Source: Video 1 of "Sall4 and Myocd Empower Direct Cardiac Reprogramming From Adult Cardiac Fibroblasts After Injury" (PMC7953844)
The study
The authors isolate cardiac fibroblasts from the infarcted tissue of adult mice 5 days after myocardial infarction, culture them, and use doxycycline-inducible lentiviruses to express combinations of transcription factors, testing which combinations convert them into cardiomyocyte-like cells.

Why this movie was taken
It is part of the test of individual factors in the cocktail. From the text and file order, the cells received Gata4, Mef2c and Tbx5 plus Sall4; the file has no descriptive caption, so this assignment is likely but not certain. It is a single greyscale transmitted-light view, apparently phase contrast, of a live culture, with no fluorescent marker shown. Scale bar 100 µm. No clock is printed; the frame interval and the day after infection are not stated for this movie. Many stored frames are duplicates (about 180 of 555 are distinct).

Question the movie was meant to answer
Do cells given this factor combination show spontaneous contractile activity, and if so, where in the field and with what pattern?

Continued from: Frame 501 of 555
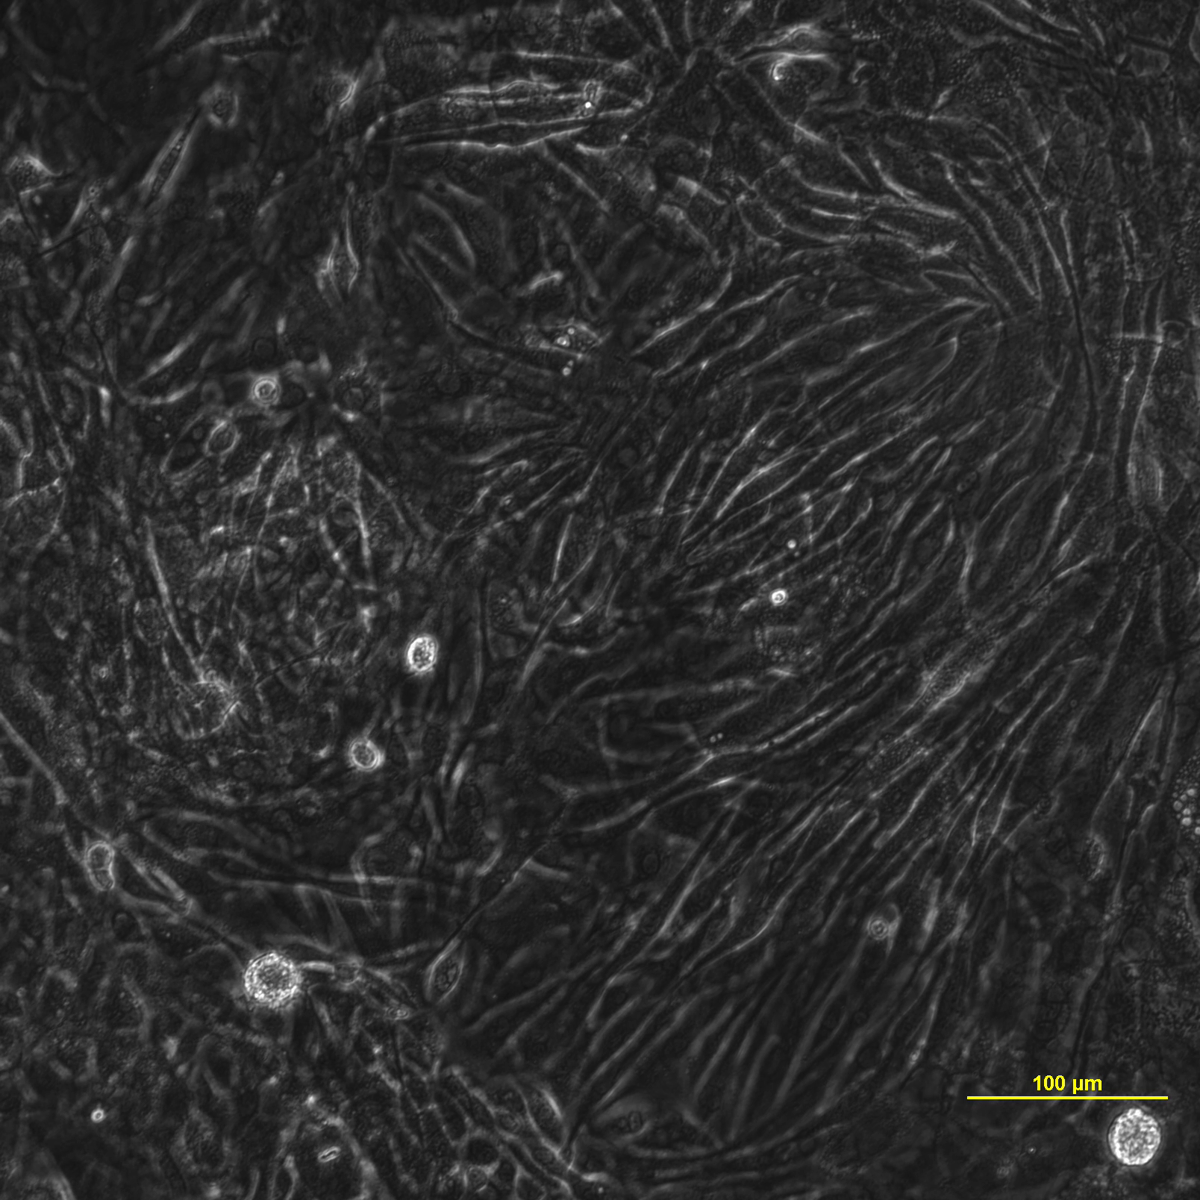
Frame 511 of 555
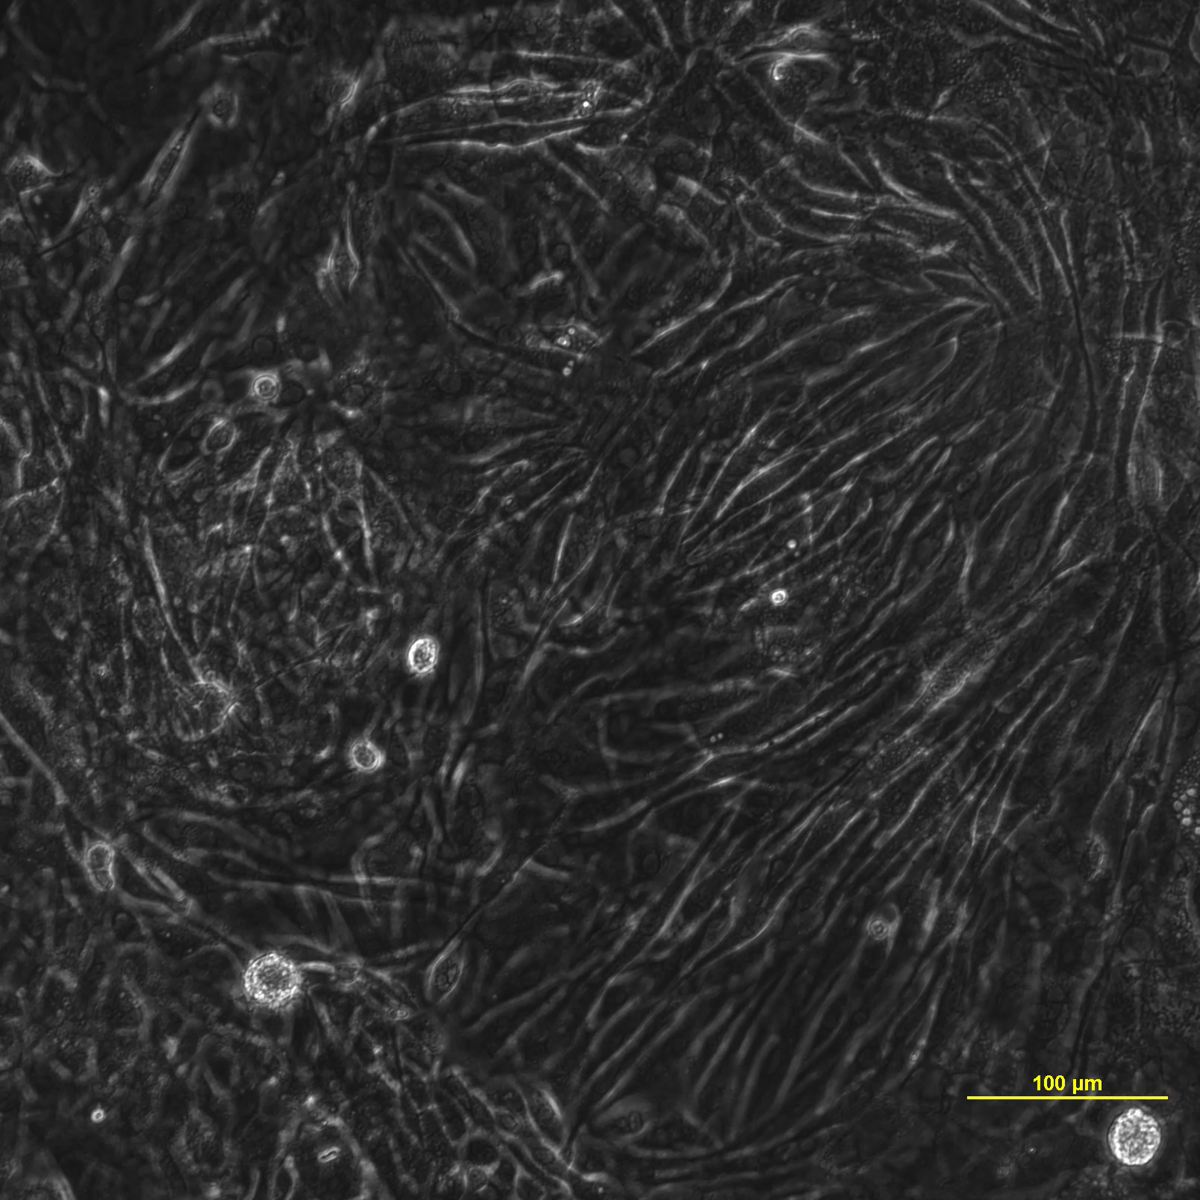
The cells of the disordered patch relax together. At frames 510–511 the two rounded cells at the fan's upper end move back outward by about 1.5–2 µm, to within about 0.4 µm of rest, and those on the opposite side move away from them by about half a micrometre. Strands and granules between them spread out again. The middle bundle's refractile body and the large rounded cell below the patch hold position, so opposite edges moving apart is hard to explain by stage drift.

The drawn-in posture from 501 to 509 is one stored picture that is not renewed, so it does not show a sustained contraction. The patch released about four-fifths of its pull in one step after frame 94 as well. This reproducible shortening and release fits calcium reuptake letting sarcomeres lengthen, with rounded passengers carried by recoil of the stretched attachments, and it argues against a lasting stress-fibre pull. As the patch relaxes, spindles at the top margin begin a small pull of under 1 µm, so activity moves to a neighbouring group.

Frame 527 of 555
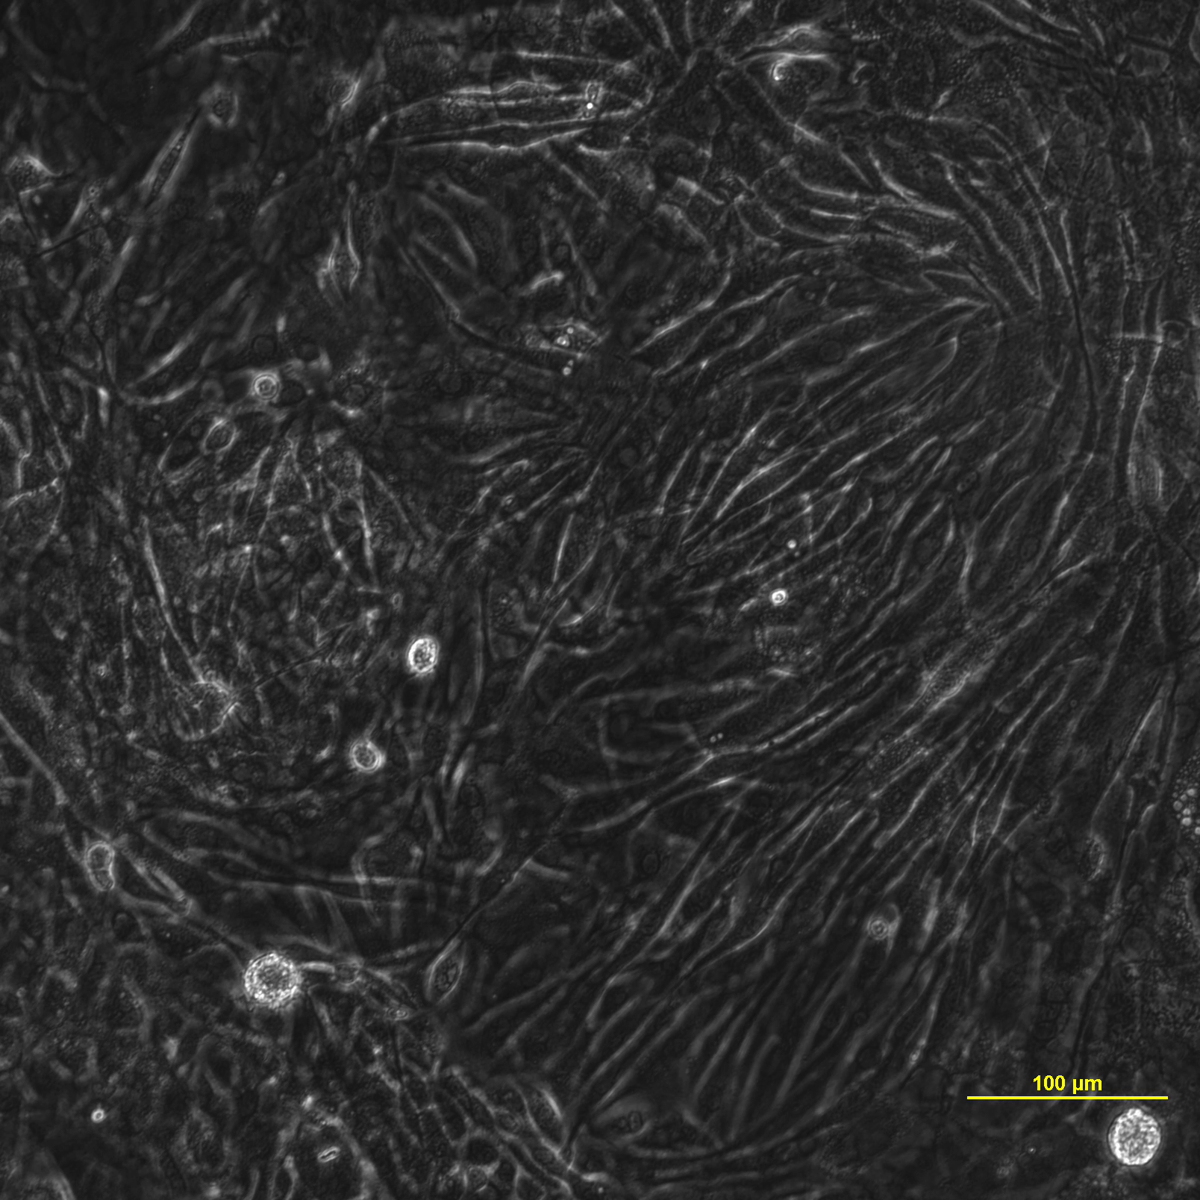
The cells of the disordered patch finish relaxing, and the spindles at the top margin contract. The rounded cells of the fan drift back to within about 0.3 µm of rest and stay there, and the middle bundle's refractile body does not move. This posture is the same as in every earlier pause, so it is the resting length, with calcium probably low and sarcomeres lengthened.

From frame 519 the top-margin spindles and the cells running from them toward the dark convergence point are drawn about 1 µm together. The granular cell above that point, with its small bright granules, is pulled about 0.6 µm toward them, so the granules are passengers of this pull and not loose debris or moving vesicles. The same group contracted at frame 85 in the same way, then just before the patch and now just after it. These cells therefore form a third active site, probably beating with their own timing; weak gap-junction coupling or traction from neighbours may sometimes align it with the others.

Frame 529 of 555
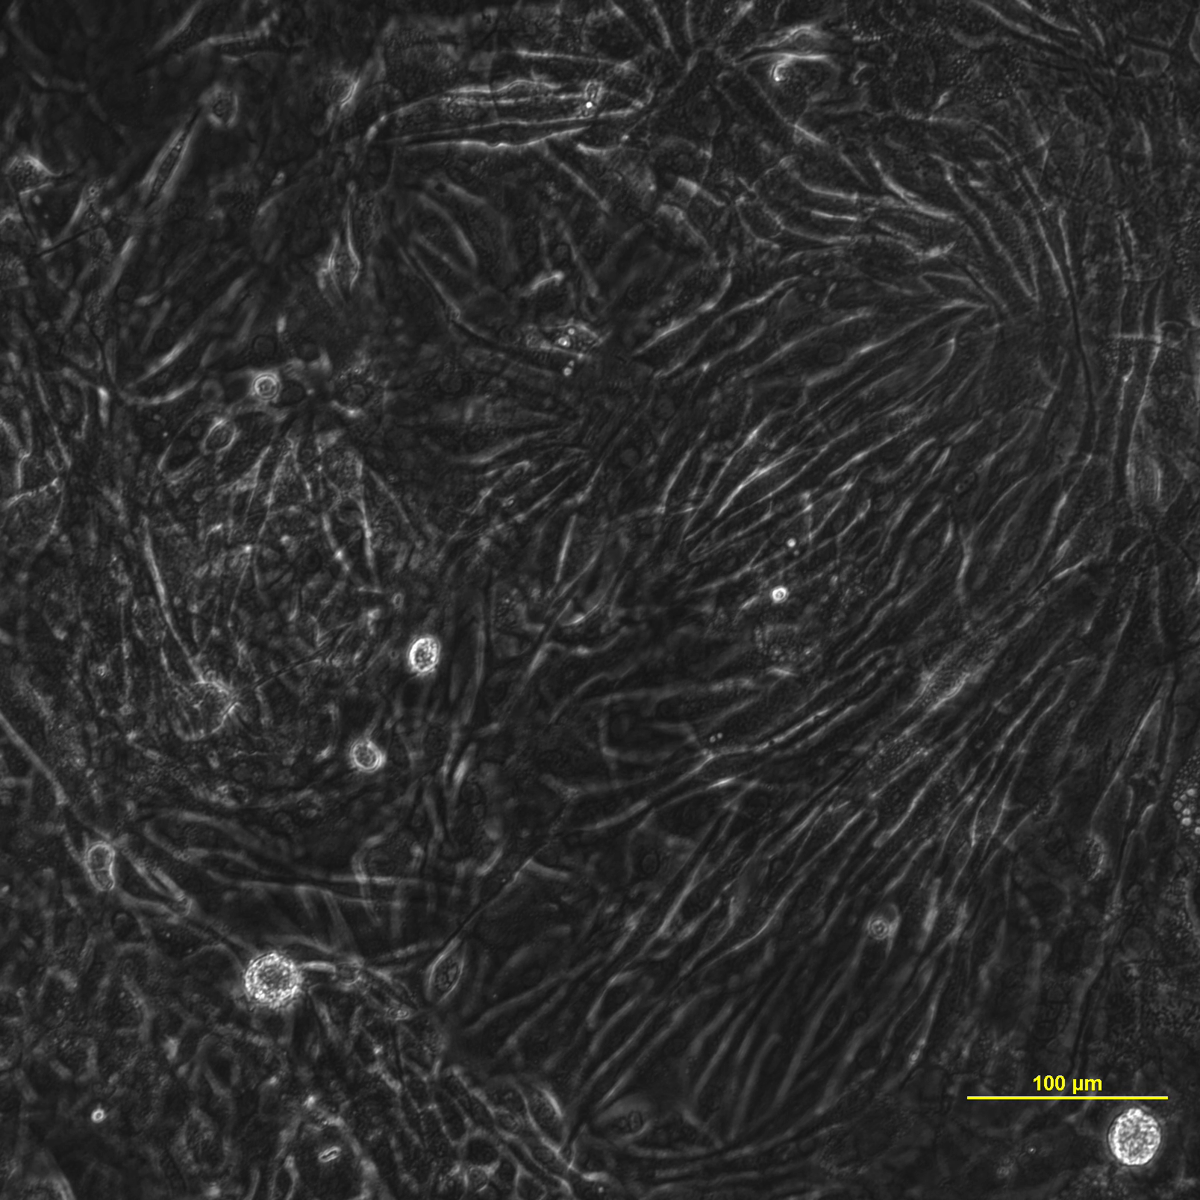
The middle bundle beats for a fourth time, while the disordered patch stays relaxed. At frame 529 the looped spindle ends near the dark convergence point move about 1.5 µm inward, spindles of the far convergence move roughly as far the opposite way, and the refractile body is carried about 1.3 µm. The long outer bundle is displaced as well, so nearly half of the field takes part. The fan's rounded cells barely change, and the rounded cell at the field's far corner does not move, which rules out stage drift.

Onset comes 158 frames after the third beat, against 157 and 157 for the earlier intervals, so this group keeps a steady rhythm. A spontaneous pacemaker among converted cells, with calcium release shortening sarcomeres across coupled spindles, fits best; passive cells are probably dragged along. The patch beat about 28 frames earlier and does not join now. Two sites with separate timing are therefore much likelier than one coupled patch, even though they once contracted together.

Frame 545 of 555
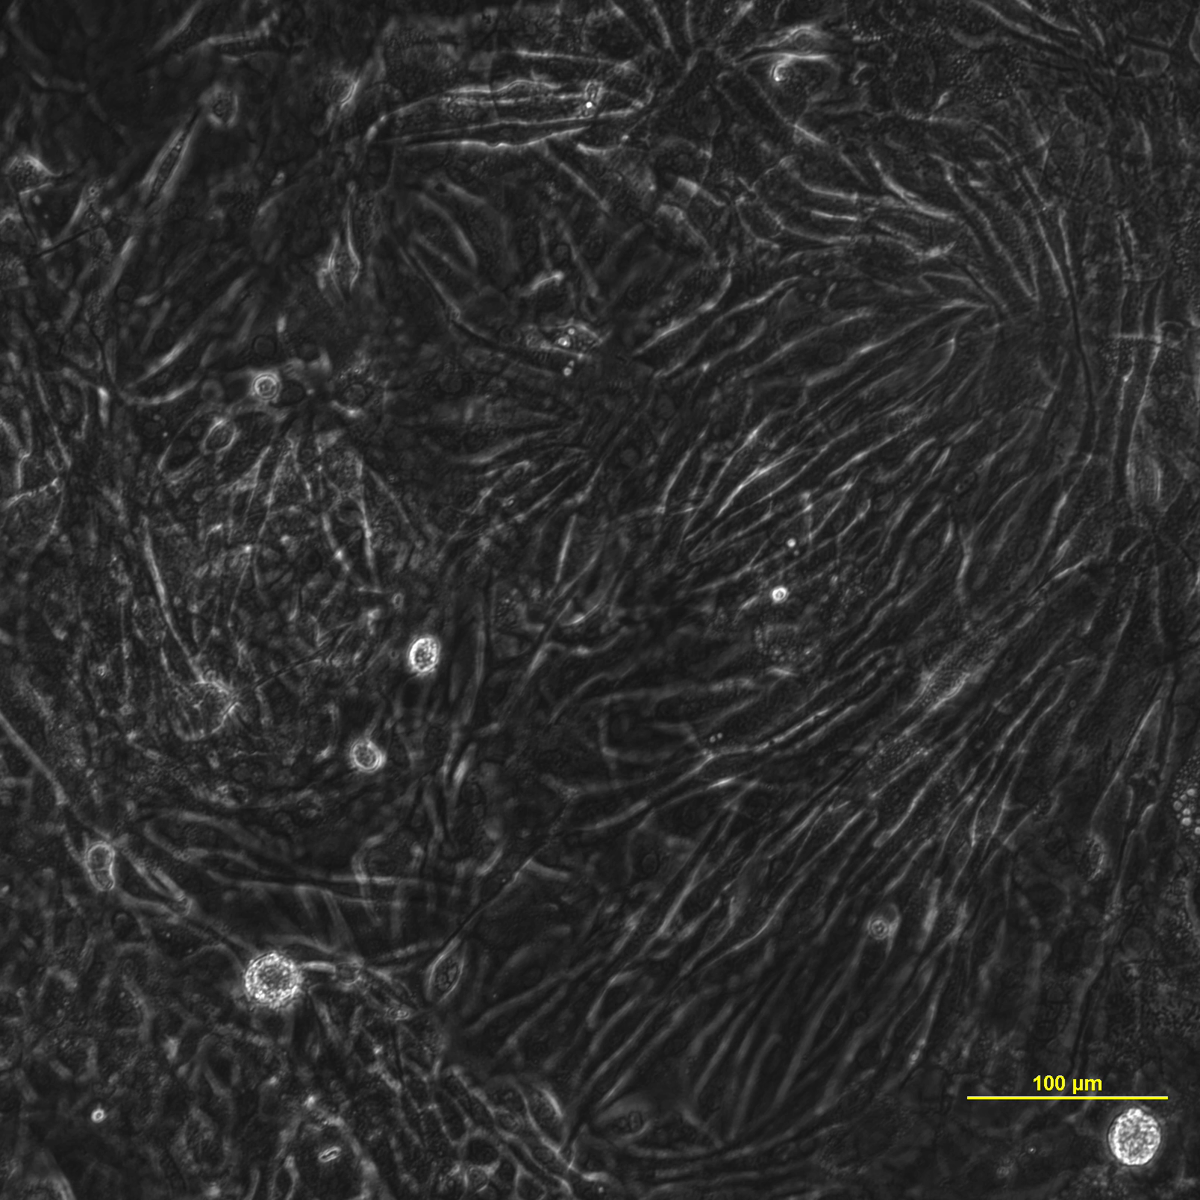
The middle bundle is seen only in its contracted posture through frame 545, and this tells us little about how long the contraction lasts. The refractile body, the looped spindle ends and the far convergence keep their frame-529 positions. The picture was due for renewal near frame 538, as it is about every nine frames elsewhere, but it does not change there, so one moment of the culture was probably dropped or repeated. In the first and third beats the bundle had released part of its pull by that point.

The apparent hold is therefore not evidence of sustained stress-fibre tension or of slow calcium reuptake. The disordered patch stays relaxed, with its rounded cells at rest, so it does not follow this beat of the bundle within the time shown. The return of the middle spindles, expected if this is a beat like the earlier ones, is not yet seen.

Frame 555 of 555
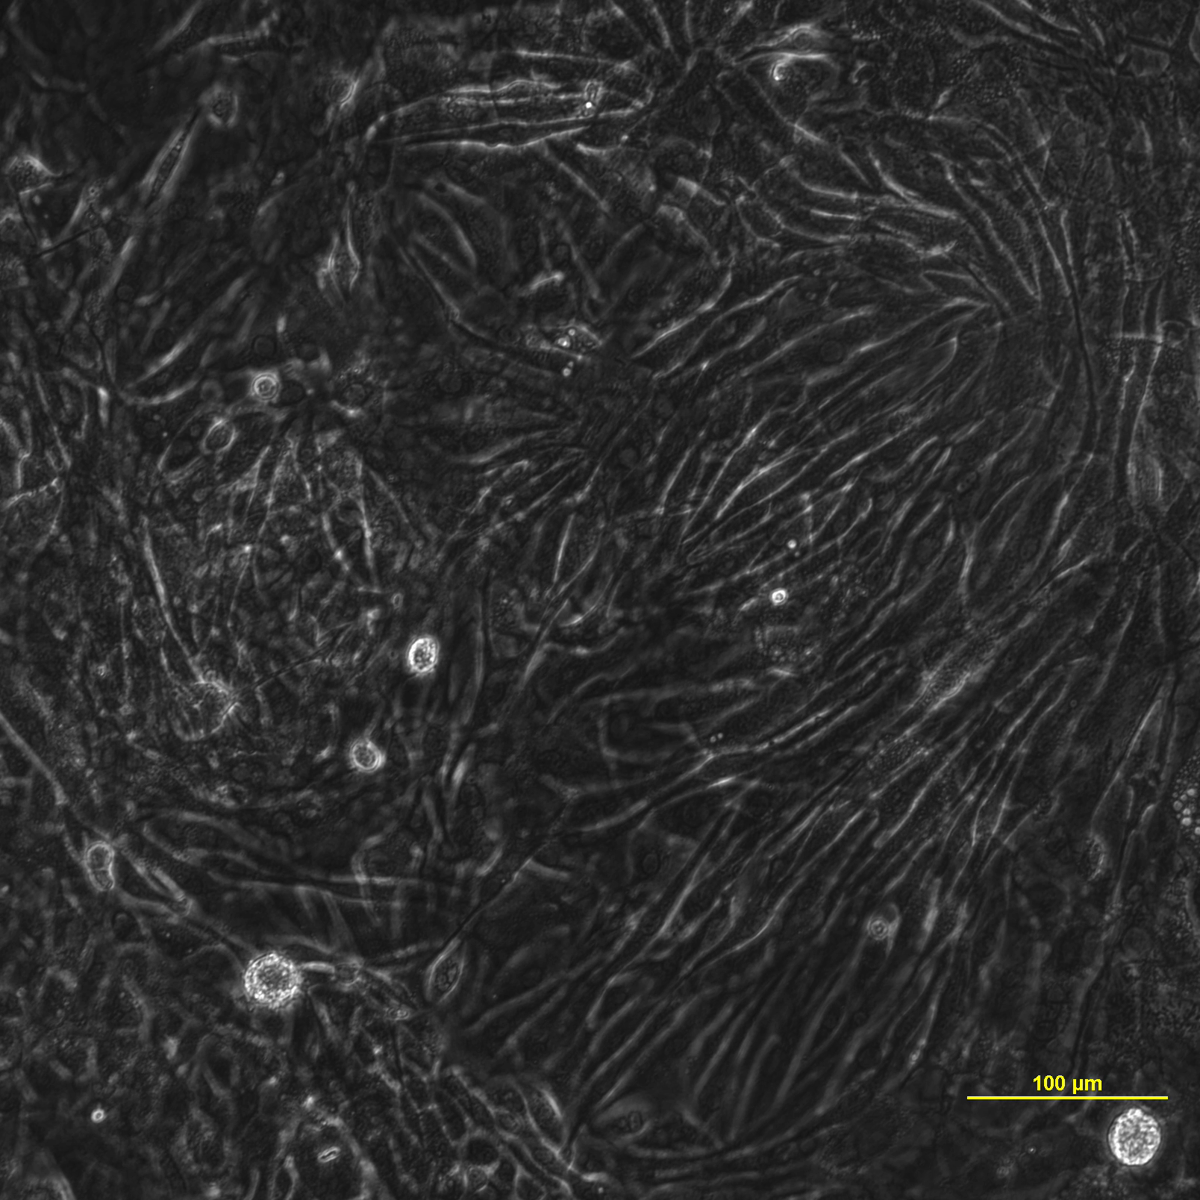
The middle bundle relaxes, completing its fourth beat. At frame 546 the refractile body moves back about 1 µm, the looped spindle ends near the dark convergence point return by about the same amount, and the far convergence lets go of about nine-tenths of its pull. By frame 555 these cells lie within about 0.2 µm of rest. Spindles beside the dark convergence point return last, as they did after earlier beats. The disordered patch stays relaxed throughout.

The cells have now gone through four similar cycles in the middle bundle, with onsets 157 to 158 frames apart, and three in the patch at unequal intervals. Repeated, fully reversible shortening at fixed places is spontaneous beating, and is best explained by calcium release and reuptake acting on sarcomeres, although neither is imaged here. The sites coincide once and are otherwise separate, so coupling across the whole sheet is partial or intermittent. Part of the moving area is probably passive cells dragged by contracting neighbours.

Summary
Cardiac fibroblasts normally hold steady stress-fibre tension. Here, after Gata4, Mef2c, Tbx5 and probably Sall4, groups of cells in a confluent sheet shorten quickly, draw in their neighbours by about 1.5–2 µm and return to the same resting posture. The middle bundle and the spindles of the far convergence contract toward each other four times, starting at frames 57, 214, 371 and 529, which is every 157–158 frames. Each pull appears within one renewal of the picture; release takes two or three, with a slower tail. The long outer bundle is displaced about nine frames after the middle in the first three beats. The disordered patch contracts at frames 94, 214 and 501, pulling its rounded cells inward from opposite sides, and spindles at the top margin contract at about 85, 214 and 519. Between beats the sheet rests, apart from small, local twitches under about 1 µm. Rounded cells and debris ride as passengers. No migration or division is seen. No calcium or sarcomere signal was imaged, so that mechanism is inferred.

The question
Yes: the sheet shows spontaneous, repeated contraction. It is strongest in the middle bundle, which has a regular rhythm, and in the disordered patch, which beats at unequal intervals (about 120 and 287 frames). Around frames 214–223 both contract together and about seven-tenths of the field moves; at 57, 371 and 529 the bundle beats without the patch, and at 94 and 501 the patch beats without the bundle. Coupling is therefore partial, with at least two sites. A companion movie of the same field, with a fluorescent label whose identity is not given, shows the same two sites moving in the same directions, the bundle every 148–176 frames and the patch with it or up to about 10 frames later. The rate in beats per minute cannot be given, because the frame interval is unknown. Without a control lacking the factor, the movie does not show that Sall4 caused the beating.

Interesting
The patch and bundle are sometimes aligned and sometimes separate. Two pacemaking groups may be joined by weakly conducting fibroblasts. In other work, fibroblasts placed between cardiomyocytes conduct slowly, and the joined cells lose and regain synchrony (PMC3123623). Chance alignment or mechanical pulling could also do this. High confidence in the separate timing, low in the cause. Wide-field calcium imaging with connexin 43 knockdown, or cutting the cells between the sites, would test it.

Small groups twitch during the pauses without spreading. One group of middle spindles moves at frames 11–19, 168–185, 325–343 and 455–472, once before each beat of the bundle. It could be local calcium release that fails to excite neighbours, or a site that helps to set the rhythm. High confidence in the movement, low in its role. Simultaneous calcium and voltage imaging would tell.

The contraction rises faster than it relaxes. Slow calcium reuptake in immature cells, or sluggish recoil of passive neighbours, could explain this. Moderate confidence in the asymmetry, limited by the coarse sampling. Fast, time-stamped imaging of calcium and motion with a SERCA inhibitor would separate them. Fibroblast lineage tracing with troponin T and α-actinin staining after filming would show whether the moving cells are converted fibroblasts, passive neighbours or surviving cardiomyocytes.

